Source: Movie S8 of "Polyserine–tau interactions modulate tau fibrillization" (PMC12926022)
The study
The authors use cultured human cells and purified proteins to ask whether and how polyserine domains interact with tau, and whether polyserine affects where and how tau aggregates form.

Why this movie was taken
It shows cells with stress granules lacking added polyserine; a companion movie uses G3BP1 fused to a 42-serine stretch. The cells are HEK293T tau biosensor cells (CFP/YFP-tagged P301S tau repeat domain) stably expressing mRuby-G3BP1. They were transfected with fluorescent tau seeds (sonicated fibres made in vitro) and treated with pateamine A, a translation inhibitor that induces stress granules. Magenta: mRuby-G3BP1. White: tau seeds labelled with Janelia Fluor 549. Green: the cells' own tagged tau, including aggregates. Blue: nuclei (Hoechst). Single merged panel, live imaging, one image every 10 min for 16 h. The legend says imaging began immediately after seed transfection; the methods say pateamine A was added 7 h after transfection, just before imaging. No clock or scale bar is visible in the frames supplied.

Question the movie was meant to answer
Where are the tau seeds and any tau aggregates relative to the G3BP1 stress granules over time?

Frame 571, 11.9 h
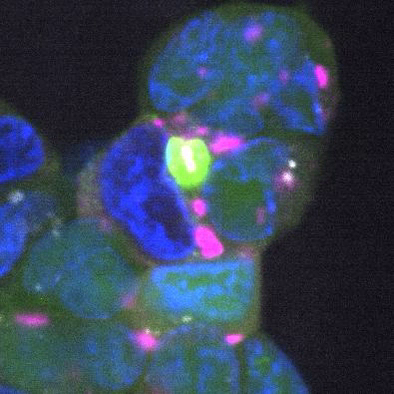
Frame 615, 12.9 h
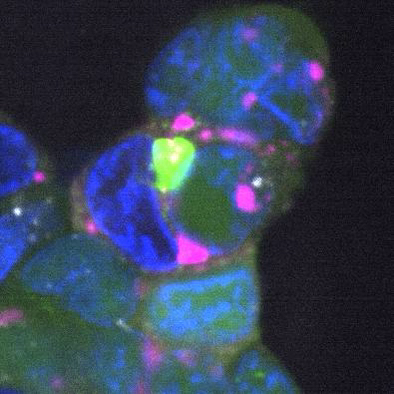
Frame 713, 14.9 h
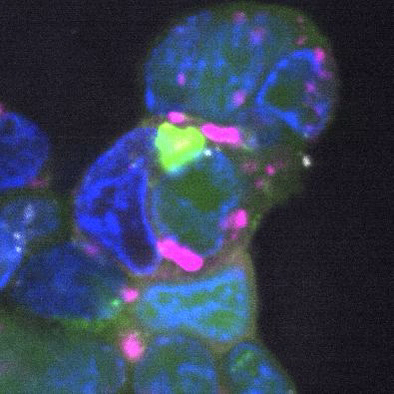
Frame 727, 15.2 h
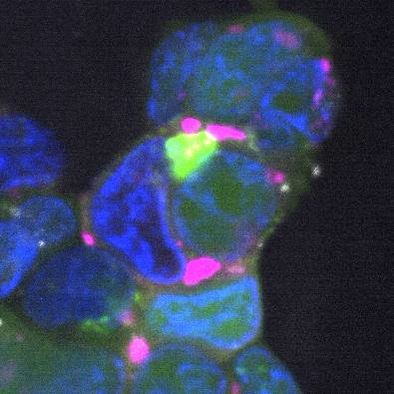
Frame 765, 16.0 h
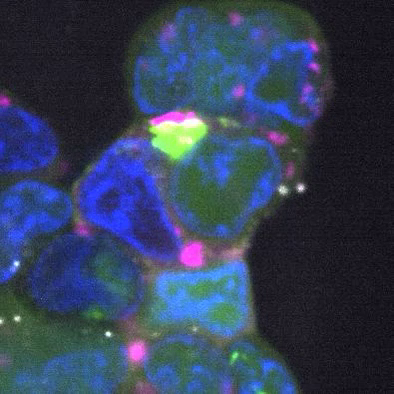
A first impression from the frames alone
Reporter bodies over a nucleus, without a visible cytoplasmic aggregate or G3BP1 partner. Seen: a reporter streak is distinct from about 12.6 h, appears as several spots at 14.2 to 15.2 h and is a bright branched body by 16.0 h. It lies in Hoechst-poor areas, has no obvious granule on it, and the nucleus still holds diffuse reporter. Known: tau aggregates in these reporter cells can occupy nuclear speckles. Inference: this may be a second aggregation route in the same field, many hours after the first cell and independent of stress granules. A cytoplasmic fold over the nucleus remains possible.

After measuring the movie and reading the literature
Late tau specks over one cell's nucleus
In one cell at the edge of the picture, specks and streaks of the cell's own tagged tau brighten over the nucleus without stress granules on them, while the nucleus keeps its haze of free tau; most of that cell and its earlier history are out of view.

One cell decides this finding, and the decisive tests cannot be run: there are no z-sections, lamin or speckle marker, and most of the cell lies below the image. The first reader saw tau reporter bodies over this nucleus and wondered whether they are a second aggregation route, independent of stress granules.

The bodies are real. From frame 601 the strongest green spot in this nucleus averages 39 grey levels above its surroundings, against 9-13 in three control nuclei, and ends at 86. Their colour is that of reporter rather than seed (red-to-green contrast 0.53 against 1.01), although seeds and bodies were partly pre-sorted by colour. No G3BP1 granule lies on them; one cell cannot show independence as a cause.

Several measurements go against the description. The signal drops to 22-24 in some images. Before frame 601 streaks are visible by eye, but the mean peak of 19.6 only modestly exceeds controls at 9-16. The nucleus enters the field at about 9 h, so onset and delay are unknown. The bodies are not strictly in Hoechst-poor areas: median corrected rank is 61.5%.

Location is probable, not proved. Hoechst surrounds the bodies on most sides in most frames, and the gaps lack granules and seeds, but the nucleus is lobed and the bodies come and go. A cytoplasmic fold remains possible.

Nuclear tau bodies are known in this cell line. Movies S3 and S5 show them on SRRM2- and PNN-marked speckles in cells with large cytoplasmic aggregates. The nearest paper, a preprint from the same laboratory, finds that every cell with nuclear aggregates also has a cytoplasmic one, which comes first. The likeliest reading is the ordinary one, with the cytoplasmic partner out of view.

One feature fits less well. Nuclear reporter in this cell stays at 96-98, whereas it fell from 166 to about 50 in the one cell where I could measure it beside a growing cytoplasmic aggregate. In S5, two nuclei that gain bodies look drained, one with a clear rim (by eye). This argues against a large hidden aggregate but not a small one. No other movie of five showed a nuclear body without a visible cytoplasmic aggregate. I put nucleus-only aggregation at 12%.

The source figure of this movie, S2C, stops at 6:10, before this nucleus appears. A whole-cell z-stack with lamin and SRRM2 markers, followed from seeding, would settle it.

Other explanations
(a) Small cytoplasmic aggregate in a nuclear fold, or above or below the nucleus, about 25%. For: lobed nucleus with green-filled gaps; body changes shape and fades between images; late spot at the edge of the upper lobe; Hoechst at the peaks is often not low, as overlap in depth would give. Against: Hoechst on most sides, and no granules, seeds or reddish cytoplasmic tint in the gaps. Not testable without z-sections.
(b) Nuclear aggregate with no cytoplasmic aggregate, about 12%. For: undrained nucleoplasm and none visible in plane. Against: much of the cell is outside the image, history before about 9 h missing, 0 of 5 other movies show it, and published counts found no such cell.
(c) Non-aggregate enrichment, noise or seed bleed-through, about 5%. Against: three control nuclei give mean peaks 3-4 times smaller after f601, and seed colour differs. For: before f601 the excess over controls is small.

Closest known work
Nearest: PMC12934672 (opened; same laboratory, bioRxiv Feb 2026). Same: HEK293T tau biosensor, nuclear aggregates appearing late, without exogenous seed, in speckles. Differs: all its cells with nuclear aggregates also had a cytoplasmic one, usually followed by a perinuclear ring. Left as new: one example under pateamine A beside G3BP1 granules, with undrained nuclear reporter.
PMC9934293 (opened). Same: biosensor cells with nuclear tau aggregates; tau aggregates independent of PatA stress granules. Differs: no nuclear aggregation under PatA in the passages read.
PMC8428099 (opened). Same: seeded 4RD-YFP cells with small bead-shaped inclusions 'most likely seen in the nucleus'. Differs: no stress granules or labelled seeds in the passages read.
PMC12926022 is the source. Lester et al., Neuron 2021 (PMC8141031) is known only through citations; not opened.

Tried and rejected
Noise or compression as the cause after f601: rejected by control nuclei. Seed bleed-through: disfavoured by colour, with the selection caveat. Strict confinement to Hoechst-poor areas: not upheld after bleed correction. Onset at 12.6 h: not established; fainter streaks are seen earlier but only slightly exceed controls. Draining by a large hidden aggregate: no fall in the target, clear fall in the one positive-control cell. Nuclear bodies without a visible cytoplasmic aggregate elsewhere: none found by eye in 5 movies. Published exceptions: six searches found none. Not run: segmentation of nuclei in S3 and S5 to measure draining there.

